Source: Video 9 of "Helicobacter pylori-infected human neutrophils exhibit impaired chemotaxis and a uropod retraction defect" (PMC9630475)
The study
The authors purify neutrophils (PMNs) from the blood of healthy donors, keep them uninfected or infect them with H. pylori, and film their migration in chemoattractant gradients, with or without drugs acting on myosin IIA or ROCK.

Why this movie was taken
It shows PMNs treated with Blebbistatin (25 µM), an inhibitor of myosin IIA ATPase activity, assayed at 8 hours; the list names no infection for this movie. Cells were loaded in the top chamber of an EZ-TAXIScan device and 1 µM fMLF was injected into the bottom chamber to form the gradient. Single panel of unlabelled cells, with no fluorescent marker. Three images per minute (about 20 s apart) for 60 min, 181 frames. No clock or scale bar is printed. The paper does not identify the large dark shapes at the top and bottom edges.

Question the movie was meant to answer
How do Blebbistatin-treated neutrophils move in an fMLF gradient, in direction, speed and cell shape?

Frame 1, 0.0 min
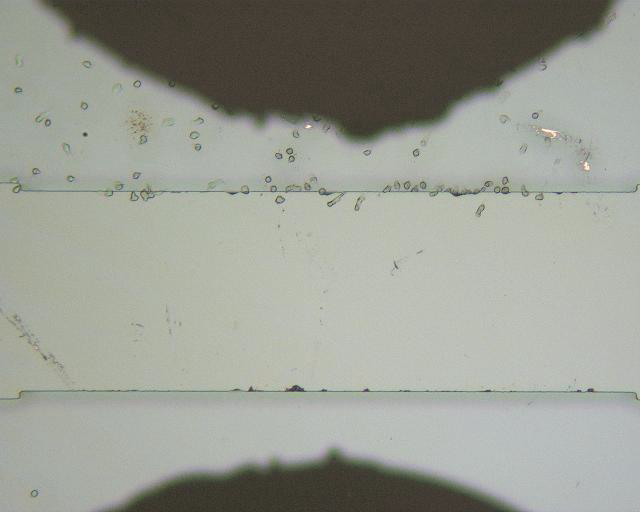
Human neutrophils have been loaded into the upper chamber of the device, and a shallow terrace separates them from the fMLF injected below. Neutrophils sense this formylated peptide, a mimic of bacterial products, mainly through the Gi-coupled receptor FPR1. From other work, the receptor drives PI3K and Rac signalling, which pushes out a branched-actin front on the side facing more fMLF. Meanwhile RhoA, ROCK and myosin IIA contract the back, suppressing stray protrusions and pulling the uropod free. Blebbistatin blocks the myosin ATPase, so the experiment asks what is left when the front can still sense and protrude but the rear contracts poorly: is direction kept, is speed lost, do tails stretch?

At this moment the response has barely begun. Most cells are still in the loading chamber, many of them compact and rounded, and others are lined up along the terrace entrance. Only a few have entered, and the terrace beyond them is empty of cells. Three of these are already elongated, with their long axes roughly along the expected gradient, which suggests that some treated cells can polarize, although squeezing into the shallow gap could also lengthen them. The gradient itself is invisible, and one frame cannot show movement or which end leads.

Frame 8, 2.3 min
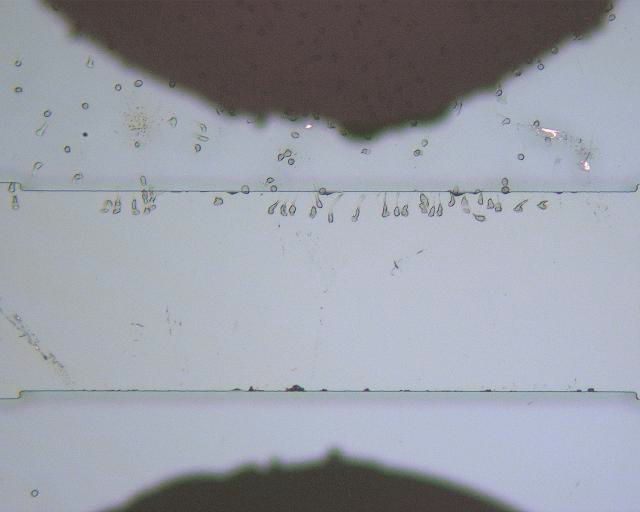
The treated neutrophils sense the gradient and push out fronts toward fMLF, but many do not bring their rears along. Nearly all the cells lined up at the entrance have moved onto the terrace, most of them within the first minute or so, and they now form a ragged row. This argues that FPR1-to-Rac signalling and actin-driven protrusion still work. The broad end leads, and by 2 min many cells trail thin tails back toward the entrance, giving them a tadpole shape. With myosin IIA inhibited, the uropod probably cannot generate enough force to break its adhesions, so the cell stretches, though the step at the entrance may also snag it.

The early entrants have gained little ground and later cells have nearly caught up with them, as expected if tethered tails hold cells back. One of the three early elongated cells turned sideways to the gradient, so its initial alignment was not stable polarity. Many cells deeper in the chamber remain rounded. In the authors' separate recording of untreated cells at 8 hours, cells at this time are mostly compact with no such tails, although they cross the same kind of step, so the drug is the likelier cause.

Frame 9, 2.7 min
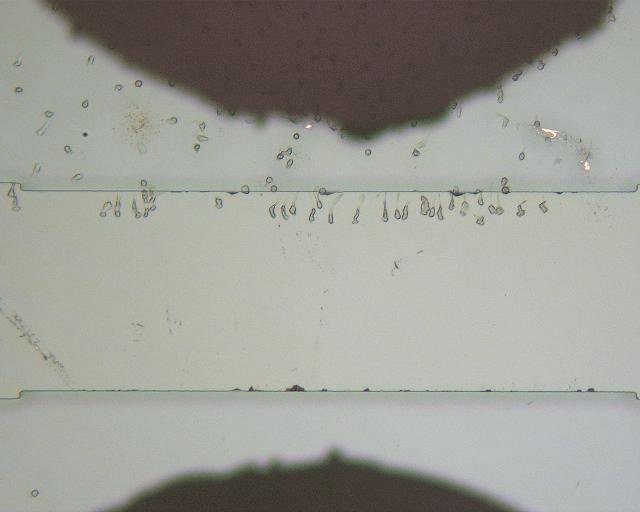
The neutrophils on the terrace keep edging toward fMLF, but in these 20 s most gain only a fraction of a body length. The advance is uneven: several cells at the two ends of the row move forward a little, while two long-tailed cells near its middle hardly change position. Their thin tails still stretch back toward the entrance. This fits a front that goes on protruding while the rear stays anchored, probably because inhibited myosin IIA cannot pull the uropod free. One short interval cannot rule out an ordinary pause.

Cells also change shape and tilt as they go, so their fronts are still active, though most continue to point down the terrace. The rounded cells at the entrance have not entered, and no clear new entry replaces the first wave. They may be unresponsive or held at the step. The far terrace remains empty of cells; its overall change in tone is illumination.

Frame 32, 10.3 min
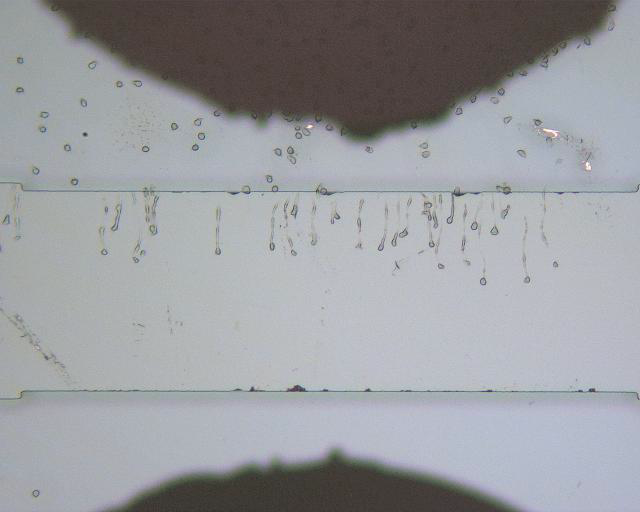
The neutrophils keep climbing toward fMLF, but their rears lag so far behind that the cells are drawn out into long threads. Compact leading bodies pull away with tails several body lengths long, nearly all parallel to the expected gradient, so sensing and front protrusion clearly outlast the drug; what fails is probably myosin IIA-driven retraction. Several tails now end well inside the terrace, so the entrance step cannot be the only anchor, and adhesion to the surface likely contributes.

Many tails carry swellings, perhaps where cytoplasm or the nucleus is held up. By 9 min, a few small bodies appear separated from their threads, notably one near the edge of the row. They may have torn free, or the link may be too thin to see; that body does not spring ahead.

The leaders advance fairly steadily but have covered less than half the terrace, and others linger near the entrance. Most cells in the chamber are now round, and few new ones enter.

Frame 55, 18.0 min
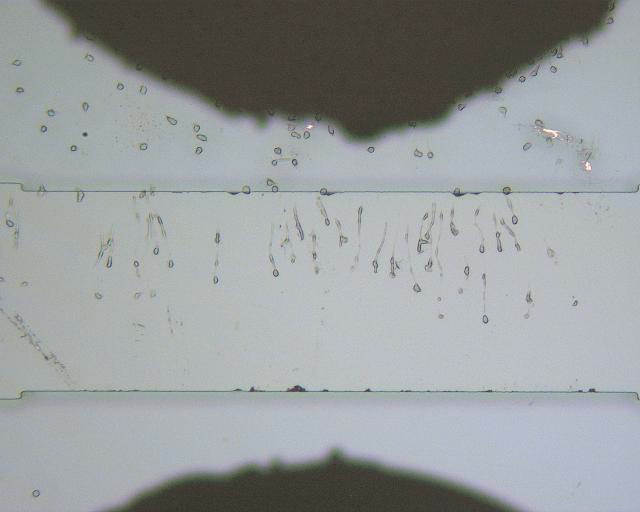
The neutrophils' rears are now following, slowly and unevenly, so retraction is delayed rather than abolished, which softens my earlier wording. Many tails that began near the entrance now end well inside the terrace. The foremost cell's tail has shortened to about half its former length, its end now a moving swelling. A neighbour's tail has gathered into an irregular clump behind a faint body. Front traction and membrane tension probably peel off adhesions without much myosin; residual motor activity is another possibility.

The foremost cell slows after about 13 min, but is over halfway across; most cells are well behind, and none has reached the far side.

Small bodies that seemed detached keep advancing, about as fast as intact cells or slightly faster, one drifting sideways. Another stretches and becomes two by 16.7 min, one stalled, one moving on. This supports fragmentation, though invisible threads remain possible; neutrophil fragments lacking nuclei can crawl in other studies.

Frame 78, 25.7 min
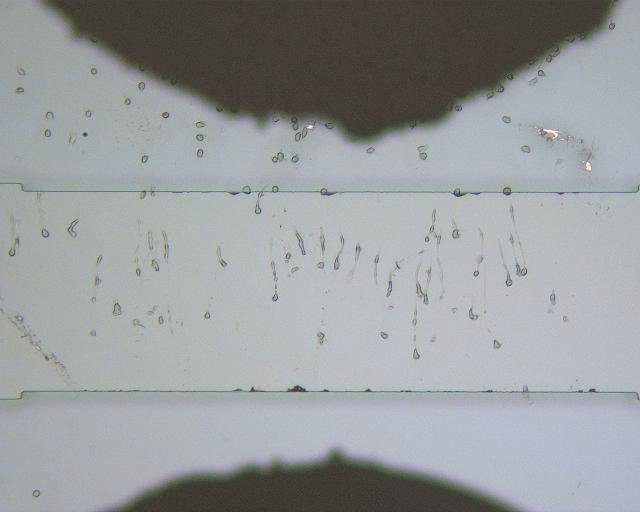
The first neutrophil has now crossed the terrace. It is the neighbour whose tail had gathered up behind it: with only a short rear, it overtakes the former leader by about 22 min and covers about 40% of the terrace in under 8 min. So sensing and actin-driven crawling persist with little myosin IIA activity, and delayed retraction is probably a major brake. In the authors' separate untreated recording, the first cells cross at about 10 min.

The rear cannot be the whole explanation. The former leader's rear swelling catches up with its body by about 22 min, yet it makes little ground, broadening while a hair-thin strand persists behind. Another cell covers about a third of the terrace while trailing a long, beaded thread. Adhesion strength or incomplete inhibition may differ between cells.

A front can also lose ground. Between 22 and 23.3 min, one stretched cell upstream of the former leader slips back by about one and a half body lengths, puts out a side arm and gathers up, probably because its front lost grip while its rear held.

The small separated bodies near the former leader now creep slowly. A few late cells enter with fresh tails, and one bends into a V, possibly a poorly suppressed side protrusion. Many cells stay strung out in the near half.

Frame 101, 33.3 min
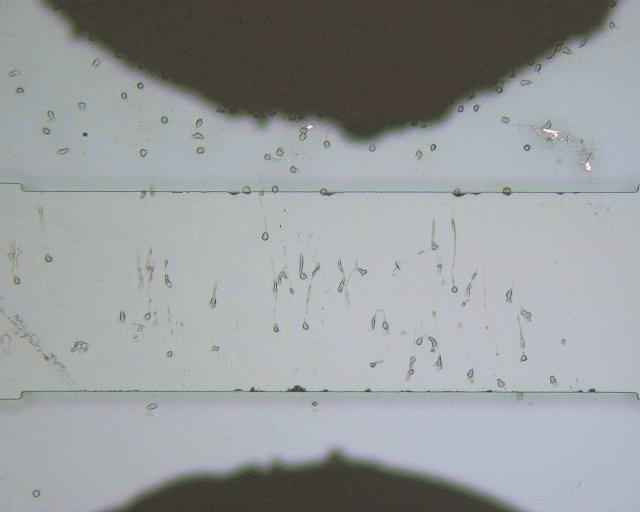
More neutrophils now reach the far side, and the gap between fast and tethered cells widens. A compact, short-tailed cell covers about 40% of the terrace in under 4 min and exits; another compact cell leaves farther along the edge, while the former leader creeps to just short of it. This again points to the rear as a major brake on crawling.

The clearest case is a cell that was compact at 25.7 min, having gathered up after an earlier stretch. It advances quickly at first but leaves its rear where it stood, drawing out a thread many body lengths long, then slows from about 29 min. Because this thread forms inside the terrace, the entrance step cannot be its cause; surface adhesion without enough myosin IIA pull is likelier.

Polarity is also loosening. The V-shaped cell straightens, covers over half the terrace, then arches again. Elsewhere, two bodies that were well apart at 25.7 min meet at about 30 min, then move on side by side, joined behind by a thin loop. They are probably two cells that stuck together on contact and are drawing out a tether as they separate, rather than one cell splitting into two fronts.

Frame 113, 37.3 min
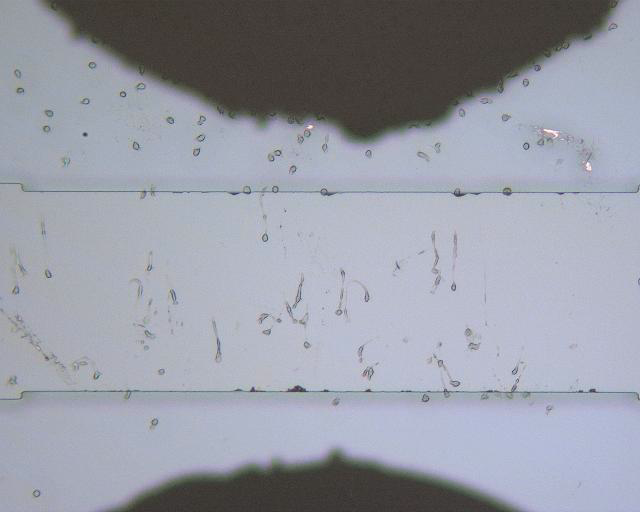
The leading wave of neutrophils is now leaving the terrace, while tethered cells still lag. Several reach or cross the far edge, so the directional response persists after more than half an hour. Few, if any, new cells replace them from the chamber.

The long-tailed cell just upstream of the middle shows the rear working slowly: its body holds still for 4 min, yet the tail end moves forward by about a fifth of its length. This supports delayed retraction, probably by peeling of adhesions under tension or by residual myosin IIA activity. It also shows that some release at the rear need not free the front at once.

The two bodies joined by a loop lose their visible link by about 35.3 min, and both keep crawling. Since they approached each other as separate bodies, this fits two cells breaking an adhesive tether, and each still has a working front. Meanwhile, a sideways-pointing cell turns down the gradient, drawing out a curved thread, so its front reorients although its rear stays held.

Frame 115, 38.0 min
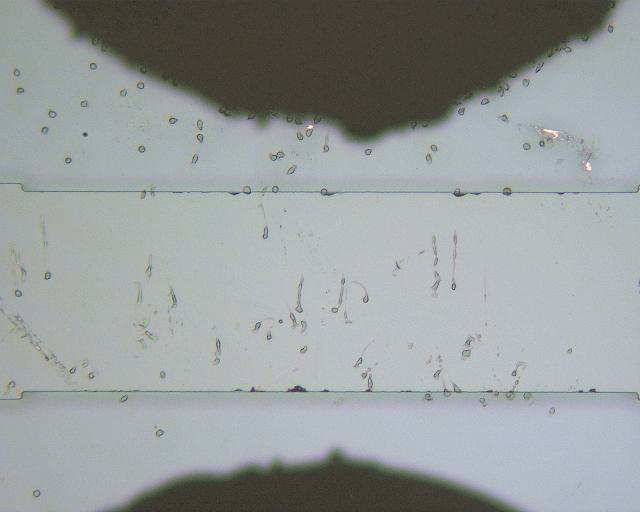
The neutrophils' tethered rears can release abruptly, but release brings little immediate gain at the front. Near the far edge, one cell's tail end holds nearly still for 20 s, then jumps forward in the next 20 s, leaving the cell more than a third shorter and a faint remnant close to the old tail end, while its front edges ahead only slightly. Delayed retraction therefore includes sudden steps, probably when a cluster of adhesions fails under stored tension, rather than only the slow peeling I emphasised.

The cell closest to the entrance also takes up part of its rear. The swelling in its tail moves forward by more than a body length and joins the body, while the leading tip edges back by only a fraction of a body length. Material from the tail can therefore reach the body while a thin strand still extends toward the entrance. Whether the small backward shift reflects lost grip or just a change of shape cannot be told here.

Most other long-tailed cells barely move, including the one with the curved thread, so rear release remains unsynchronised between cells.

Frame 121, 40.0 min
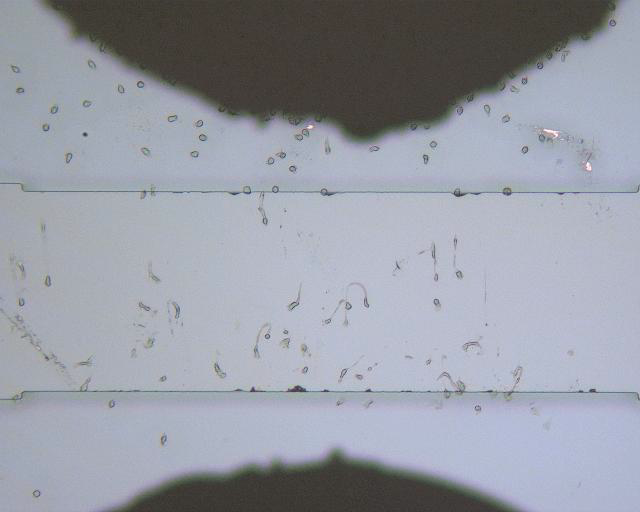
The neutrophils' tethered rears stay put while some cell bodies move backward. In the right-hand cell of the long-tailed pair right of the middle, the bulk shifts back about one and a half body lengths between 38.3 and 39.0 min while its tail end holds. A second lobe forms on the thread behind the body and takes over as the front lobe shrinks, and the cell then creeps forward again at a slant. Its front may have lost grip against stored tension, but the two-lobed stage also fits cell contents moving into the rear lobe. The cell nearest the entrance goes through the same steps, so this is not a single accident.

The pair's other member loses the body ahead of it: that body moves on and its visible link to a swelling on the thread disappears. The leading body could be followed as a separate cell from at least 33 min, before the two came into line, so two cells have probably parted.

Left of the middle, one front advances about two to three body lengths and pays out a thread that arches toward a neighbouring body. Similar arches appear elsewhere, suggesting competing fronts within one cell, though adherent neighbours are possible. Meanwhile a few cells cross the far edge, but no new cells clearly enter.

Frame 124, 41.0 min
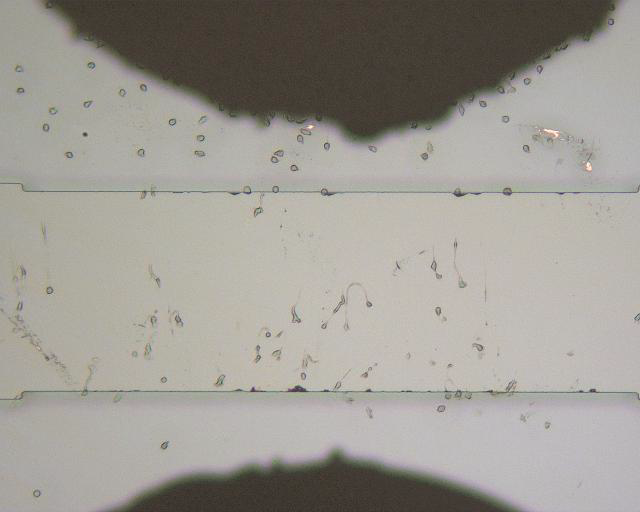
Several neutrophils now take up their stretched rears within a minute, so myosin IIA inhibition does not stop all rapid retraction. The arched cell near the far edge, right of the middle, holds its shape at first, then draws in one arm and gathers at the other by 41.0 min. Probably one front won and the losing arm let go; membrane tension may help settle polarity when contraction is weak. Two cells at the far edge also bring their rears up to it, where the opening may help.

In the left cell of the long-tailed pair, the bulky upstream part rounds up and slides forward to the smaller front end while that end stays put, so the rear of this cell was delayed, not lost. The other member's body regains some ground with its tail end still anchored.

Near the entrance, the cell's bulk shifts back again by about a body length, onto a lobe behind it, so its front still fails to hold its gains. Beside the tall arch, the cell's bulk shifts onto another branch, again suggesting competing fronts, though touching cells remain possible.

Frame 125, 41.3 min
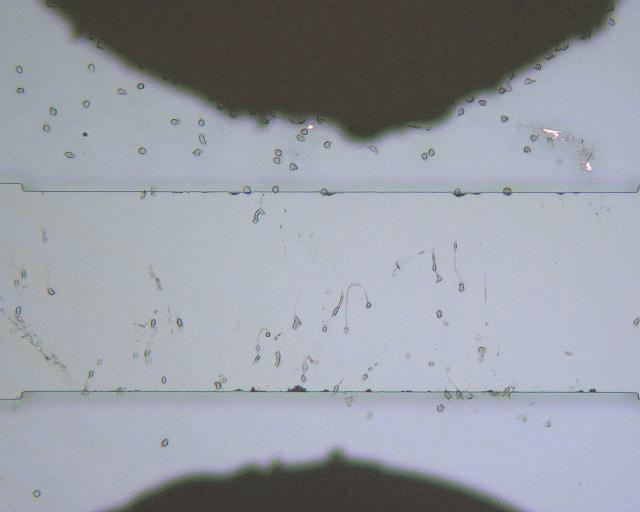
The neutrophils mostly hold or slowly regain ground in these 20 s, with no large recoil and no clear new entry. The cell that drew in its losing arm near the far edge, right of the middle, now lengthens along the gradient. It was lying sideways, so it has probably rebuilt a single front toward fMLF, which suggests that steering recovers once one front has won.

In the long-tailed pair, the body that recoiled earlier creeps on by less than a body length while its tail end stays anchored. Its partner's rounded swelling is drawn out thin again as the leading body edges forward, so the catch-up I described was temporary. Both fit protrusion reloading tension against a rear that myosin IIA cannot readily free.

The cell nearest the entrance also stretches forward, reversing part of its slip. Left of the middle, one tailed body advances about a body length, while the tall arch barely changes, leaving its competing ends unresolved.

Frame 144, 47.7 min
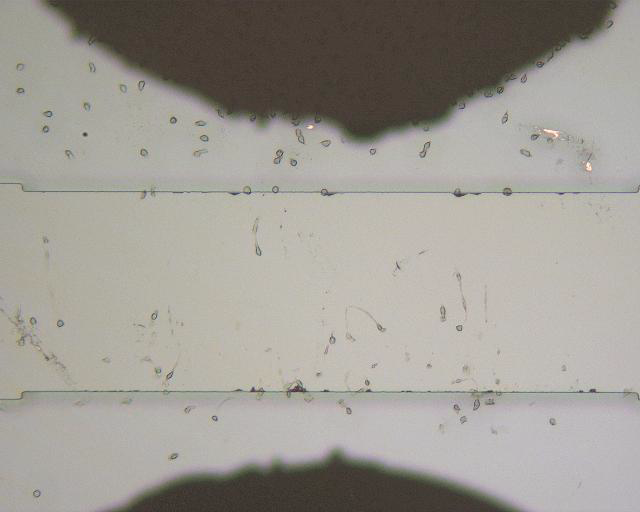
The neutrophils' stretched rears now resolve differently in two neighbours, so rear inhibition slows release without fixing its outcome. In the long-tailed pair right of the middle, the left cell's body creeps forward while its rear swelling stays well back until about 44.7 min. The rear then slides in over some 3 min along a thin link that stays visible, leaving a compact cell. Gathering in the rear brings no clear burst at the front. The body that parted from this cell earlier does not rejoin it but keeps moving toward fMLF, as expected of a separate cell.

The right cell's body pays out a longer thread, then has no visible link to it by 47.7 min, which suggests tearing. The thread keeps its own swelling, and its far end has moved forward by about three body lengths during these minutes, so even the long-anchored rear was advancing.

The cell nearest the entrance gains about three body lengths, with its tail now inside the terrace. In the tall arch, one end recoils, then advances, but both ends persist. Compact cells near the right move steadily toward or over the far edge, and the terrace empties without clear new entries.

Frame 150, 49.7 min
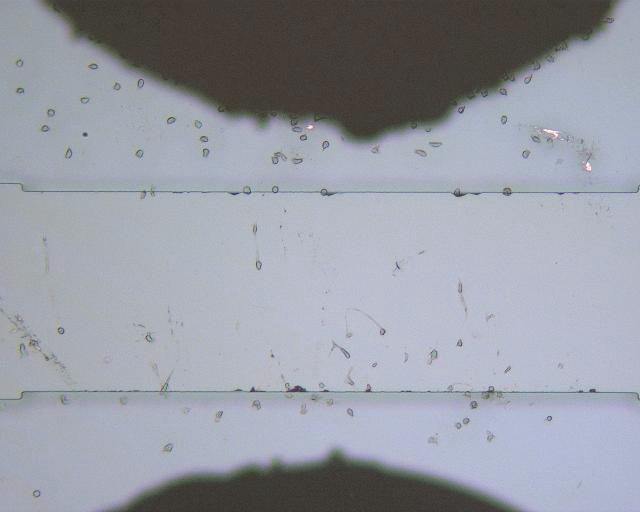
The neutrophils' front and rear remain poorly coordinated, and a freed rear now does coincide with faster crawling. The cell right of the middle that had gathered itself in covers about a fifth of the terrace in 2 min, fairly steadily, so my earlier remark that gathering brought no gain was premature. Its neighbour, which lost its visible link to the thread, advances only about a third as far, so release alone does not set speed; tearing may have cost it cytoplasm.

The thread left behind shortens from its upstream end. A fainter strand beside it collapses toward its leading end and becomes a small spread body by 49.3 min. Myosin IIA inhibition thus still permits strand retraction, probably through membrane tension, actin disassembly or residual motor activity.

The cell nearest the entrance moves its front about a body length, while its rear swelling lags and the link thins. The tall arch hardly changes, and no new cell clearly enters.

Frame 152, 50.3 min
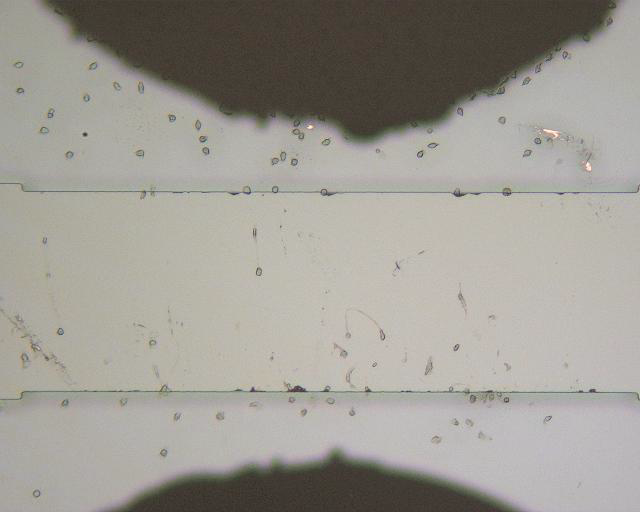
The neutrophils again show that long-held rears can give way within 20 s despite myosin IIA inhibition. The forked cell at the far edge, left of the middle, has two trailing arms until 49.7 min, then loses most of its right arm by 50.0 min; only a hair-thin strand remains there, while the left arm persists. Just upstream of that edge, near the middle, a stretched cell draws its body into a rounder shape between 50.0 and 50.3 min, keeping a short trailing arm and gaining nothing at the front. Sudden adhesion failure under stored tension is a likelier reason for the lost arm than steady contraction, though residual motor activity remains possible.

Right of the middle, the freed cell keeps its earlier pace while lengthening again, whereas its torn neighbour still crawls at less than half that rate. The thread's swelling also slides forward. Nearest the entrance, the front gains somewhat more than the rear, so the thin link stretches slightly.

The tall arch persists. Some chamber cells change shape, so they are not inert, but none clearly enters.

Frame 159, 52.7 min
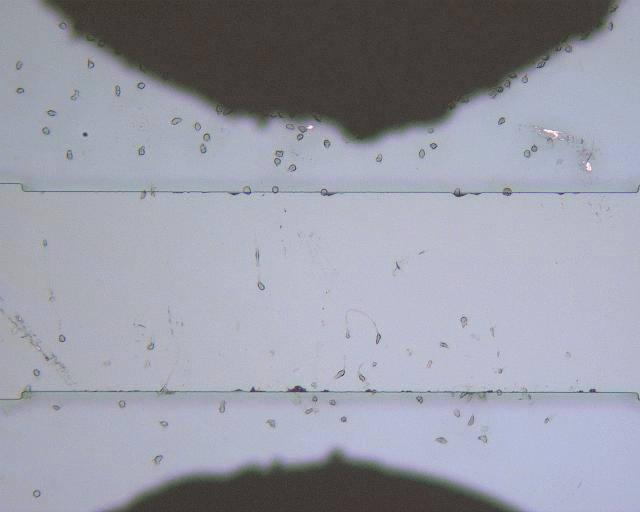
The neutrophils' stalled rear parts are now catching up with, and even outrunning, their fronts. The swelling on the thread right of the middle draws in its thin ends, becomes a compact, cell-sized body by 52.0 min, and travels about an eighth of the terrace. The torn neighbour that once led it stalls, then drifts sideways and slightly back. So the rear piece can still polarize toward fMLF and may hold much of the original cell. Both pieces trace back to what looked like one compact cell at about 26 min, so one cell has probably split into two motile parts, although two overlapping cells cannot be excluded at this resolution.

The freed cell crosses the far edge between 51.3 and 52.0 min. The small spread body left by the collapsed strand lengthens along the gradient and creeps forward.

Nearest the entrance, the rear now gains more than the front, shortening the link, and the swelling on the far-left thread also outpaces its leading body. Slow adhesion release under tension, rather than full myosin IIA contraction, remains likely. The tall arch persists, and no cell clearly enters.

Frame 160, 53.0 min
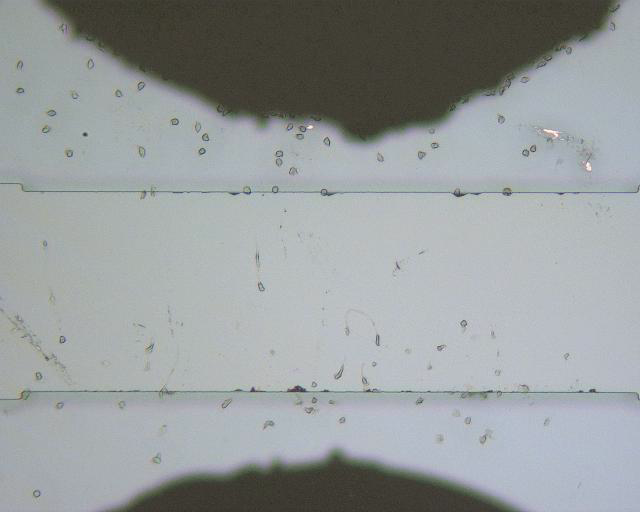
The neutrophils change little in these 20 s, but cells still in the loading chamber remain active without making directed progress. Several turn from rounded to pointed or angular, or the reverse, while hardly shifting position, and the round cells at the entrance stay put. Their actin cortex is evidently still dynamic, so failure to enter is not simply cell death. Probably the fMLF gradient is too shallow in the open chamber to steer them, or the step holds them back. Many cells also stay in the chamber in the authors' separate untreated recording, so staying behind is not peculiar to the drug. There, however, a few cells still occupy the near part of the terrace late on, and that chamber is more crowded.

On the terrace, a tailed cell near the far edge, just right of the middle, moves forward at a slant by about half a body length. The compact body that came from the thread gains only a fraction of its length, slower than its recent run. Nearest the entrance, front and rear barely move. The tall arch's right end lengthens slightly along the gradient while its left end slips back a little, but neither has yielded, so the competition remains unresolved.

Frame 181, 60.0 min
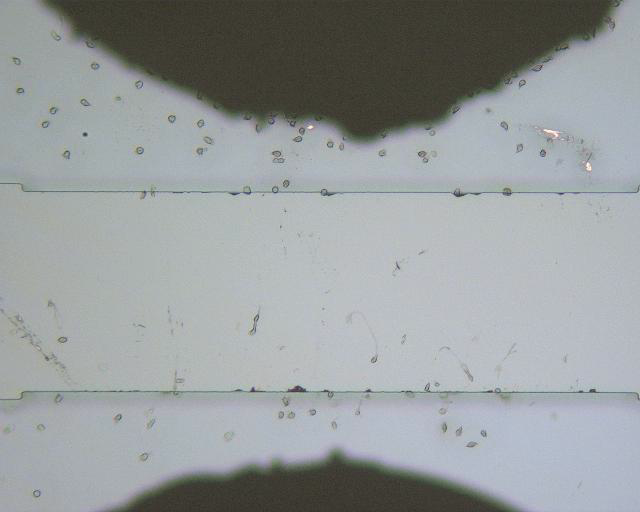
The neutrophils end the hour still able to steer and protrude, but their rears remain unreliable. Right of the middle, the body that had gathered from the thread leaves a new tail deep inside the terrace, stretches to the far edge by 58.7 min, then slips back about a body length. Compactness was therefore temporary; protrusion probably reloaded tension until the front lost grip. Its torn neighbour resumes creeping and nearly reaches the edge.

The far-left rear swelling slides forward almost a third of the terrace while its front stays put. Nearest the entrance, rear and body merge by about 55.7 min; the cell then advances somewhat faster before elongating again. The tall arch is finally resolving: its left end draws back and fades as the right advances.

Another slender cell near the far edge turns sideways, then extends away from fMLF, probably a stray front. One chamber cell reaches the entrance by about 58 min, but no cell clearly enters. Overall, direction largely survives myosin IIA inhibition; coordinated retraction and steady speed do not. The authors' separate untreated recording supports this: most of its first wave was compact and had left the terrace within half an hour.

